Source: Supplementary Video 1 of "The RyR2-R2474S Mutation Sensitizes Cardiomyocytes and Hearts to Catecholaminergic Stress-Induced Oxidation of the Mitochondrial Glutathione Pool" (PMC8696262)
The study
The authors use mice carrying a heterozygous RyR2-R2474S calcium release channel mutation (a model of catecholaminergic arrhythmia) and RyR2-WT controls, and measure the glutathione redox state of mitochondria in isolated heart muscle cells and whole beating hearts.

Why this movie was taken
It is the whole-heart recording for the RyR2-WT control. An explanted, Langendorff-perfused, spontaneously beating mouse heart expresses mito-Grx1-roGFP2, a redox sensor in the mitochondria of heart muscle cells. The epicardial surface is imaged through a macroscope. Single panel: colour-coded ratio of emission at 385 versus 475 nm excitation; a higher ratio means a more oxidised sensor (warmer, brighter colours presumably mean higher ratio; no colour bar is visible in the frames checked). Conditions: baseline, isoproterenol (33 nM, β-adrenergic stimulation), H2O2 (200 µM, oxidising calibration) and DTT (4 mM, reducing calibration; the last frame's label reads "DDT", presumably DTT). Ratio images were acquired at 0.1 Hz; no clock is visible in the frames checked and the movie's time span is not stated. Caption scale bar: 5 mm.

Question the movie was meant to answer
Does the mitochondrial redox signal across the heart surface differ between these conditions, and if so where and how?

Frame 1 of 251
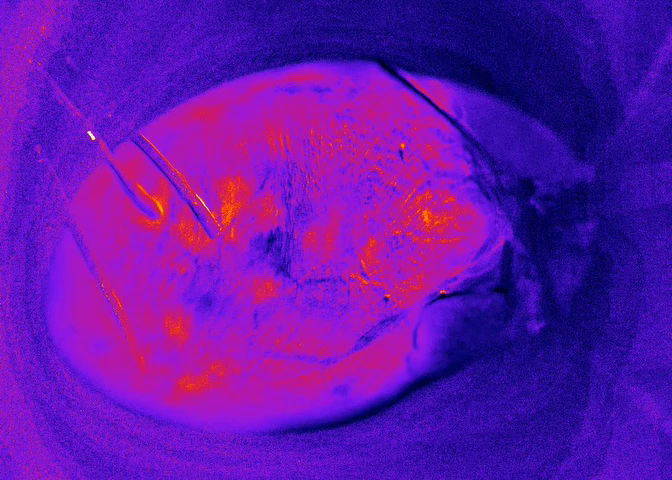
The ventricular muscle of this beating, Langendorff-perfused heart is fed through its coronary vessels, and its mitochondria supply most of the ATP for contraction. In each cardiomyocyte, RyR2 releases Ca2+ from the sarcoplasmic reticulum at every beat. Some of that Ca2+ enters mitochondria and stimulates NADH production, matching energy supply to work. Electron transport also leaks superoxide, which becomes H2O2; glutathione helps remove it and is re-reduced using NADPH. Grx1 couples roGFP2 to this glutathione pool, so a higher ratio reports a more oxidised matrix. Isoproterenol will test whether β-adrenergic workload and Ca2+ cycling shift that balance in a heart with normal RyR2, while H2O2 and DTT should mark the sensor's oxidised and reduced limits.

The heart is presumably at baseline, although no condition label is visible. The ventricles show a broadly intermediate ratio, with higher patches toward the base and scattered over the free wall. These could be locally more oxidised muscle, but curvature, motion between the two excitations and the instruments touching the surface can also distort the ratio. Branching low-ratio lines probably follow coronary vessels, which should lack the myocyte sensor. The atrial and great-vessel region at the base is low too, perhaps from weak sensor signal rather than a reduced state. One frame cannot give an absolute redox state; that needs the calibrations.

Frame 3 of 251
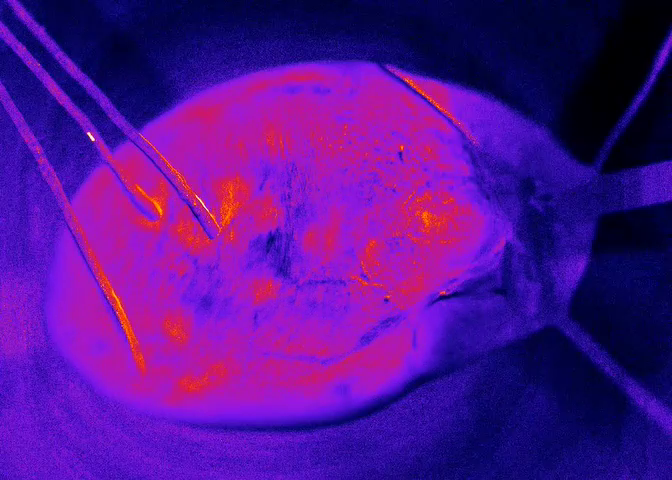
The ventricular mitochondria hold their glutathione redox balance. The free wall keeps the same intermediate ratio, which suggests that H2O2 production and NADPH-driven re-reduction of glutathione stay matched while the heart beats. No regional shift or spreading front appears, and no condition label is visible, so this is still presumably baseline.

The beat itself explains part of the pattern. At the ventricular base, the sharp, speckled high-ratio texture softened in the intervening frame and then returned, while the border with the atria also changed shape. That reversal fits capture at different contraction phases, with muscle moving between the two excitations, better than rapid oxidation and recovery. It weakens my earlier reading of the fine basal spots as locally oxidised muscle. The broader patches toward the apex persist in place, so a stable regional difference remains possible there, although those beside the instruments may reflect contact or optics. The ratio falls in the surroundings without a matching ventricular fall, so that is background, not reduction of the sensor.

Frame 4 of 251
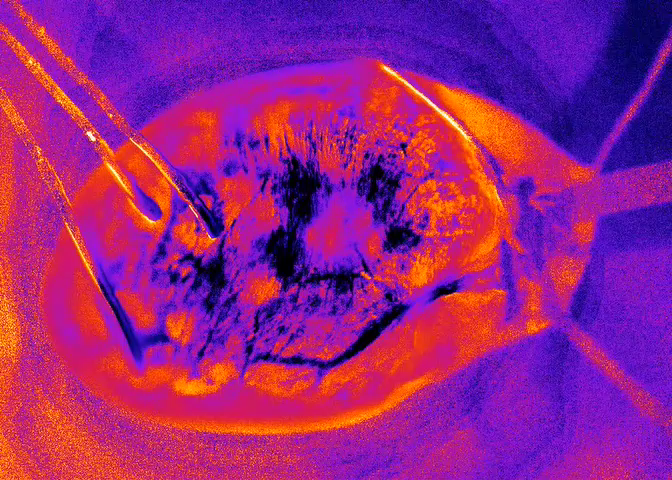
The ventricular mitochondria probably have not undergone the redox change that this abrupt pattern suggests. The atria, outer ventricular wall and basal free wall jump to a higher ratio, while patches between them and a large branching line, probably a coronary vessel, drop close to the bottom of the scale. Glutathione oxidation and re-reduction would be expected to shift cardiomyocytes gradually, not drive neighbouring muscle to opposite extremes in one frame. The sensor-free bath and instruments rise too, so a mismatch in light or motion between the two excitations is the likelier cause.

The atrial ratio rises with the bath, which supports weak sensor signal there rather than a reduced matrix. Several low patches deepen areas that were already low, with streaks that seem to follow myocardial fibres, so tissue structure shapes the pattern. Some high apical patches stay in place, leaving a stable regional difference possible. No condition label is visible, so this cannot be called an isoproterenol or H2O2 response; it would need to persist and spread independently of the background.

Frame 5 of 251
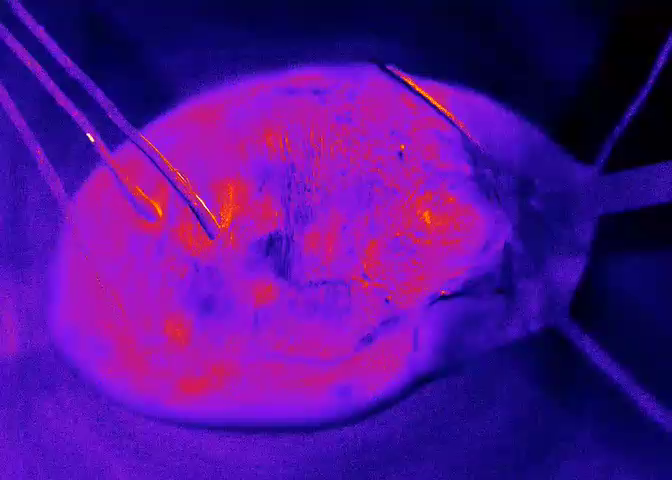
The ventricular mitochondria are back at an intermediate ratio, so the extremes of the previous frame were not a lasting redox shift. The deep low patches across the mid free wall and the high ratio of the atria and outer wall collapse together, while the bath and instruments fall too. Cardiomyocytes re-reducing their glutathione cannot explain a simultaneous drop outside the heart, nor a rise in neighbouring muscle. This supports the mismatch between the two excitations.

What survives is more informative. Several rounded high patches toward the apex and a streaked low patch in the mid free wall keep their places. They could mark stable differences in mitochondrial redox state, but local sensor level, tissue optics or residual blood, which absorbs the two excitations unequally, are alternatives. The probable coronary branch fades to broken low segments, so its depth of contrast is not a redox measure. With no condition label visible, this fits continuing baseline.

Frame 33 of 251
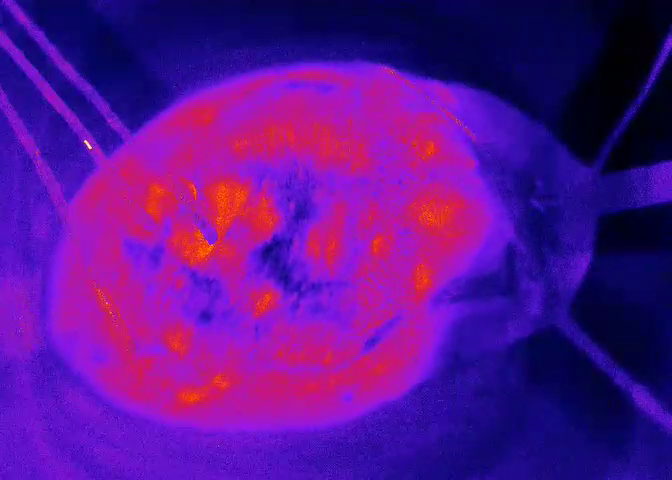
The ventricular muscle probably drifts slowly toward a more oxidised mitochondrial glutathione pool, but not uniformly. The high patches near the apex and base brighten stepwise and keep their places, and the outer wall rises too, whereas the low mid-wall region deepens and widens. The bath flickers up and back without reversing this trend, unlike the earlier one-frame jump, so a lighting mismatch explains it less well.

H2O2 production may be slightly outpacing NADPH-driven glutathione re-reduction in some cardiomyocytes. Opposite changes in neighbouring muscle argue against a single whole-heart oxidation. Uneven perfusion could contribute, since oxygen supply alters both NADH and superoxide leak; uneven photobleaching, autofluorescence or shifting tissue position are alternatives.

I had attributed the fine basal spots to motion; the speckle has indeed smoothed, but a broad basal patch remains and may be a real regional difference. No condition label is visible, so baseline drift cannot be separated from early isoproterenol exposure.

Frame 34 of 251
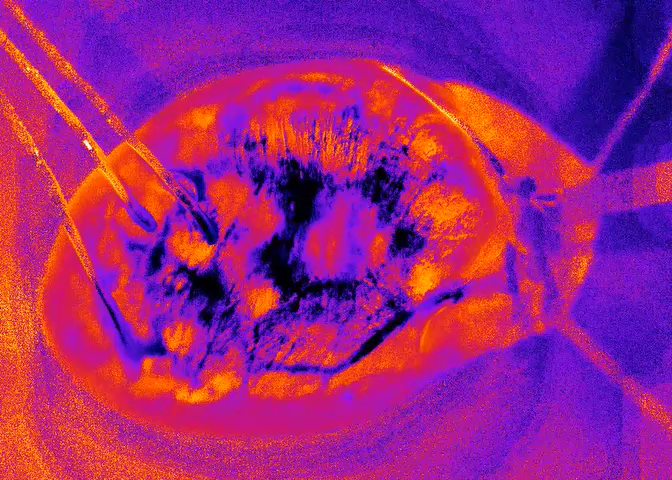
The cardiomyocyte mitochondria have probably not changed redox state here. Within one frame the atria, outer ventricular wall, bath and instruments all rise, while the mid free wall and the probable coronary branch fall to the bottom of the scale. This nearly repeats the pattern of frame 4, which had gone one frame later. H2O2 or β-adrenergic workload acts on the muscle and its glutathione pool; neither would change the sensor-free surroundings. A recurring mismatch between the two excitations fits better.

Tissue structure still shapes the result: low streaks follow the apparent fibre direction, and the deepest patches enlarge those already low. Those areas may have little usable sensor signal, so they need not be strongly reduced. The muscle island in the mid wall stays intermediate, and several rounded high patches persist.

The slow drift I read as possible oxidation now looks less secure, since it had the same opposing pattern in milder form. With no condition label visible, an isoproterenol response cannot be claimed.

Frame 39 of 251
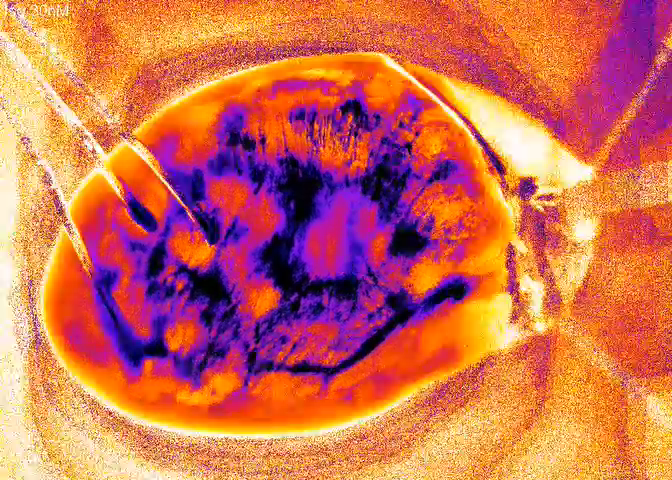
Isoproterenol is now labelled as entering the perfusate: its label appears two frames before this one, so the earlier frames were presumably baseline. Through β-adrenergic receptors, cAMP and PKA, it is known to raise heart rate, force and Ca2+ cycling through RyR2. Faster respiration could increase H2O2 production, while Ca2+ entering mitochondria supports the NADH and NADPH supply that re-reduces glutathione.

The ventricular mitochondria show no convincing redox response yet. The pattern barely changes as the label appears. Then, within one frame, the atria, heart rim and outer wall rise steeply, but the sensor-free bath and instruments rise as much or more. The mid-wall muscle island and rounded apical patches stay nearly constant, and some low areas, including the probable coronary branch, deepen. A background or excitation shift, perhaps accompanying the solution change, fits better than oxidation.

The low mid-wall pattern from frame 34 has lasted several frames, longer than the single-frame event at frame 4, but it has the same shared rise in the bath. Its longer duration alone does not make it a redox change, and it may still reverse.

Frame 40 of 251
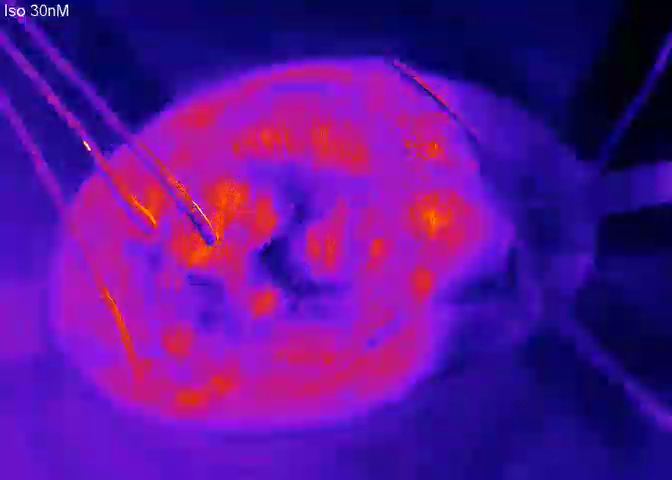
The ventricular mitochondria probably keep their glutathione balance through this first isoproterenol exposure. The atria, outer wall and sensor-free bath drop together from a very high ratio, while the deepest mid-wall areas and the coronary branch rise toward intermediate values. Glutathione re-reduction in cardiomyocytes cannot lower the bath, and neighbouring muscle would have to oxidise at the same moment. The rounded apical patches and mid-wall muscle island change far less, so they are better guides than the weak-signal rim and atria.

A low crescent survives beside the island, so it reflects a stable tissue difference: sensor level, residual blood, optics or a more reduced pool. The ventricle's basal border looks drawn in on one side, possibly because the beat was caught at another phase or the heart shifted. Stronger contraction cannot be inferred from one frame.

The whole excursion, frames 34 to 39, therefore ends with the ventricle close to where it stood at frame 33.

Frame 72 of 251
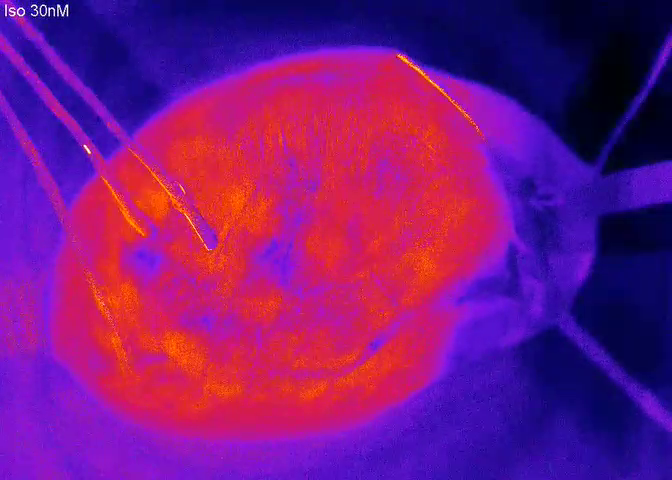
The ventricular mitochondria probably shift toward a more oxidised glutathione pool during isoproterenol, after a delay. The free wall hardly changes for about twelve frames after the label, then rises between about frames 49 and 58 and holds a higher plateau. The bath and atria rise only modestly, so this fits a tissue response better than the earlier flickers. β-adrenergic stimulation may be raising respiratory H2O2 production faster than NADPH can restore glutathione. In isolated mouse heart cells, 30 nM isoproterenol with faster pacing mildly oxidised the NAD(P)H pool (PMC7399685), which would slow that recovery.

The low mid-wall muscle gains most, although it stays below its neighbours, while patches that were already high change less. Perhaps initially more reduced or poorly perfused cardiomyocytes catch up. Motion between the two excitations is also strongest around the rise, with sharp fringes along the instruments, but the plateau holds after the fringes weaken, so motion alone does not explain it. Changed tissue position, residual blood washed out by greater coronary flow, or NADH autofluorescence could also raise the ratio. Only the calibrations can show whether the plateau nears full oxidation.

The low crescent only partly fills, so some fixed tissue difference may remain; a probable coronary branch near the base also stays low.

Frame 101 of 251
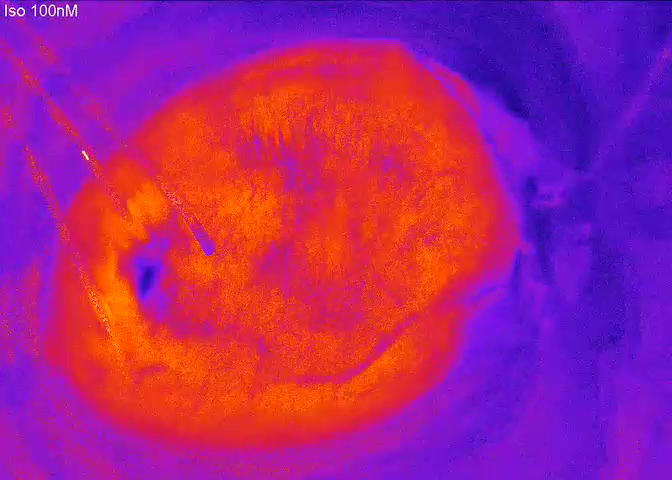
The ventricular mitochondria hold their raised glutathione redox balance through the rest of the 30 nM isoproterenol and well into a 100 nM step, which the background does not list. After the label changes at frame 85 the free wall stays level to frame 98, and only the low mid-wall muscle keeps creeping up at its earlier pace, as expected if H2O2 production and NADPH-driven re-reduction have settled at a new balance. The first dose may already have activated most of the β-adrenergic response, or the higher dose may act with a delay.

The current high ratio is not a steady climb. Frame 99 is high, frame 100 is back on the plateau, and frame 101 is higher again across almost the whole ventricle. Matrix glutathione would not be expected to oxidise, recover and oxidise again frame by frame. The sensor-free bath rises too and nearly merges with the weak-signal atria and instruments, so a change in the images explains this better than a dose response.

The apical low spot deepens and recovers with the same flickers, at frames 76, 99 and 101, so those changes need not be local redox events either.

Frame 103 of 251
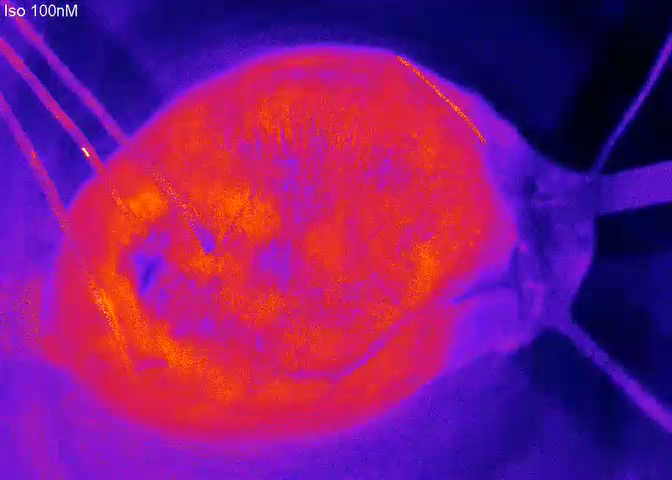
The ventricular mitochondria did not hold the high ratio of frame 101: by this frame the free wall is back on the isoproterenol plateau it held at frame 98. The rise fails the test of lasting longer than the bath change, because the bath falls with it, so it gives no evidence that 100 nM isoproterenol oxidises glutathione further.

The frame between shows why it looked like a jump. At frame 102 a straight edge crosses muscle and bath alike: above it the ventricle already has the plateau pattern, and below it still carries the high-ratio picture. That frame joins two images from different moments, so neither glutathione re-reduction nor the lamp needs to have changed part-way through.

The free wall remains well above its surroundings, with rounded high patches near the apex and low mid-wall areas visible again. These cardiomyocytes therefore probably still hold the balance between H2O2 production and NADPH-driven recovery seen earlier under isoproterenol. Their regional differences persist, though perfusion, sensor level or tissue optics could produce them. The atria keep a low ratio and stand out only because the bath fell.

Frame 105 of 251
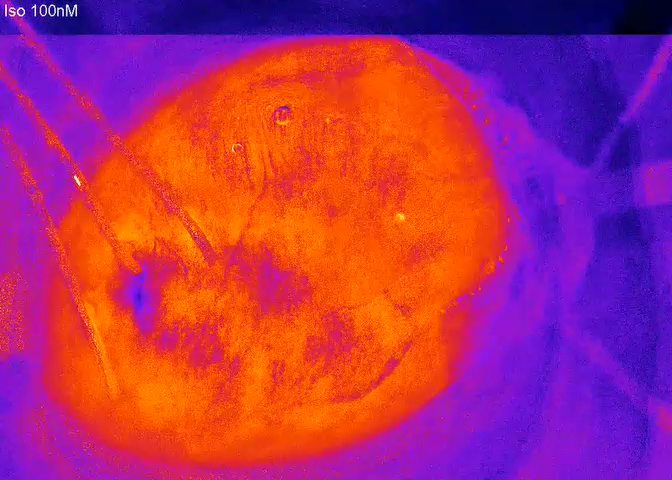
The ventricular mitochondria cannot be said to have become more oxidised here, although the ratio jumps over almost the whole free wall. The pattern matches the plateau at frame 104, then a strongly oxidised-looking heart appears in one frame, without any intermediate stage. The low mid-wall areas and the probable coronary branch near the base remain lower than their neighbours, and the sensor-free bath rises too.

The heart and instruments shift in the same step, and rounded, bubble-like rings appear on the epicardium. The strip carrying the label still shows the older picture and ends at a straight edge, so this frame joins images from two moments. The high-ratio part could belong to another stage of the recording, perhaps one with an added oxidant; that is a guess. H2O2 would oxidise matrix glutathione through peroxidases and outrun NADPH-driven recovery, which would look like this, but nothing ties it to this moment.

The atria stay low, probably from weak sensor signal. No response to 100 nM isoproterenol can be read from such a frame.

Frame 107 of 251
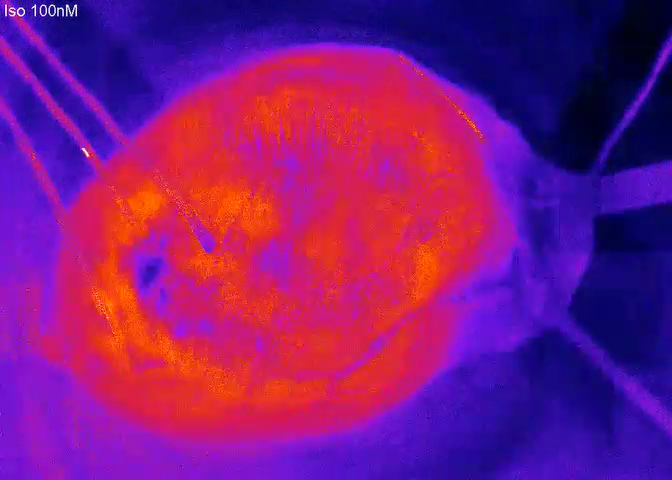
The ventricular mitochondria are still on their isoproterenol plateau. The high ratio appears in one more frame, again beneath a straight edge that leaves the older picture above it, and then the free wall returns in a single frame to the values, outline and low spots it had at frame 104. Cardiomyocytes that had truly been oxidised across the whole ventricle would not be expected to re-reduce their glutathione completely, move back and lose the bubble-like rings all at once. The two high frames are therefore best read as images from another moment placed into this stretch.

The label still reads 100 nM isoproterenol, so nothing shows H2O2 in the heart at this point. The regional pattern is the familiar one: muscle around the low apical spot stays high, the mid-wall is lower, and the probable coronary branch remains low. Cardiomyocytes may differ in redox balance there, but perfusion, sensor level or optics remain possible. No added effect of the higher dose is established.

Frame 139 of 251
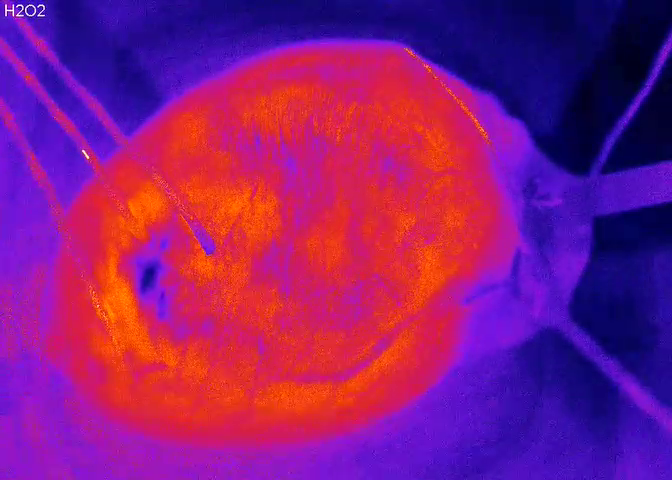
The ventricular mitochondria hold their glutathione balance through the rest of 100 nM isoproterenol, and H2O2 has not yet produced a change that stands out. Across frames 111 to 132 the free wall drifts up only slightly, mostly in the low mid-wall and outer wall, so H2O2 production and NADPH-driven recovery stay nearly matched and no step follows the higher dose. The label changes to H2O2 at frame 133, and by now the same slow slope has simply continued.

Peroxide delivered through the perfusion line must first reach the coronary vessels, and catalase and peroxidases in the tissue break it down, so a delay before matrix glutathione oxidises is expected. The atria rise by the same small amount, which could be early oxidation there or slow background drift.

Several single frames interrupt the plateau. Frames 110 and 119 show a strongly oxidised-looking heart below a straight edge, and frames 109 and 137 show it only along the lower wall; each time the next full picture is back to normal or the edge has moved. These again join images from different moments and are not bursts of oxidation. The apical low spot remains, which would fit little usable sensor signal there, or poor delivery of peroxide.

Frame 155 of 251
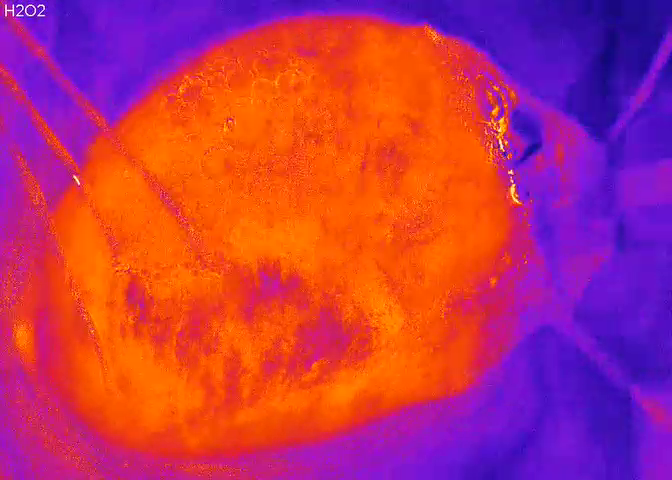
The ventricular mitochondria now oxidise strongly under H2O2. The slow climb quickens at about frame 145, roughly twelve frames after the label, then the ratio jumps across nearly the whole free wall at frame 149 and is close to a plateau by the current frame. The bath and atria rise too, by about half as much through frame 154, but here the change builds and stays, unlike the earlier flickers. Peroxide probably now enters cardiomyocytes faster than peroxidases and NADPH-driven glutathione recovery can remove it; the evenness may mean the sensor is near its oxidised limit.

Muscle in the mid-to-apical wall lags in patches, perhaps because it receives less peroxide or clears it better. The apical low spot largely fills, so I was probably wrong to consider it sensor-poor, although movement may contribute. The same pictures, down to their low patches, had already appeared at frames 105, 106 and 110, so those jumps were misplaced images of this H2O2 stage and not a response to isoproterenol.

The heart also changes shape: the ventricle looks fuller, the atrial border bulges, and the coronary branch is lost from view. Oxidant injury causing swelling or altered contraction is possible, but so is rotation. The clustered rings that wander over the epicardium are probably gas bubbles; catalase splits H2O2 into water and oxygen (PMC5878092), so they may be oxygen.

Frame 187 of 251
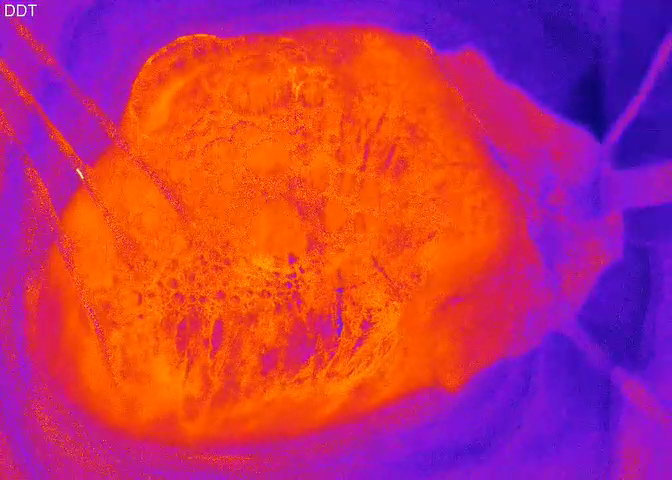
The ventricular mitochondria stay strongly oxidised: the H2O2 plateau holds, and the change to DTT has not yet reduced them. DTT is a thiol reductant that should enter cells and reverse roGFP2 and glutathione oxidation, yet the free wall keeps nearly the same high ratio eighteen frames after the DTT label, with at most a slight softening. DTT may still be reaching the muscle through the coronary vessels or being consumed by residual peroxide; oxidant-injured vessels or a failing pump could slow delivery.

The atria rise slightly further up to the solution change and then stay level, so late oxidation of atrial cardiomyocytes is possible, though altered position could contribute. The mid-to-apical low patches persist, narrowing into streaks; this weakens my idea that they merely lagged in receiving peroxide. The small rounded pits beside them look like fine foam on the epicardium, and surface structure or optics may explain the streaks.

The ventricle becomes more angular, then its outline and fine texture barely change. The instruments also lose the paired bright and dark fringes that motion between the two excitations had given them, which fits weakened beating or contracture, although the raised ratio around them also hides such fringes. At about one image per ten seconds, arrest cannot be shown.

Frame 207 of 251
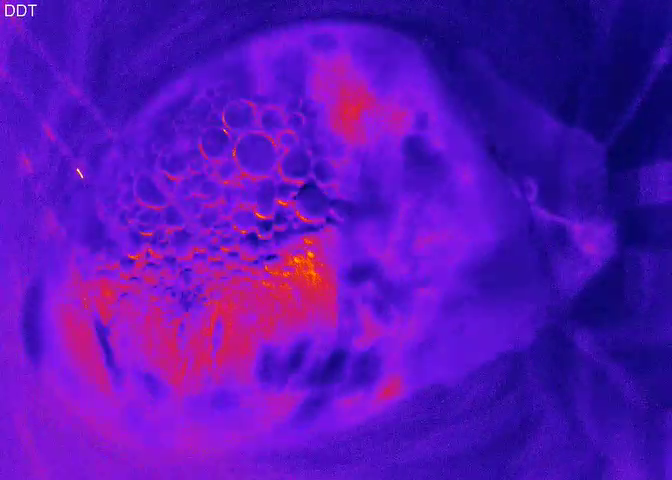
DTT now reduces the ventricular mitochondria. The thiol reductant probably reaches the matrix and, directly or through glutathione and Grx1, reverses the roGFP2 oxidation left by H2O2. The free wall holds its plateau until about frame 194. The atria and ventricular margins then soften first, before the central wall falls steeply between frames 200 and 204. If each frame is one 10-second ratio image, this takes about two minutes, plausible for perfusion and thiol exchange. The bath falls too, but less than the muscle, so a lighting change alone does not explain it.

The earlier fall at the atria and margins could reflect thinner tissue or better access to DTT. It suggests the atria carry more usable sensor signal than I had assumed, although background contributes. One basal patch lags, perhaps from slower delivery. The high mid-to-apical block has straight borders crossing muscle, so image processing or optics may sustain it rather than unreduced cardiomyocytes. The enlarging rings are probably gas bubbles on the epicardium, which obscure regional comparison.

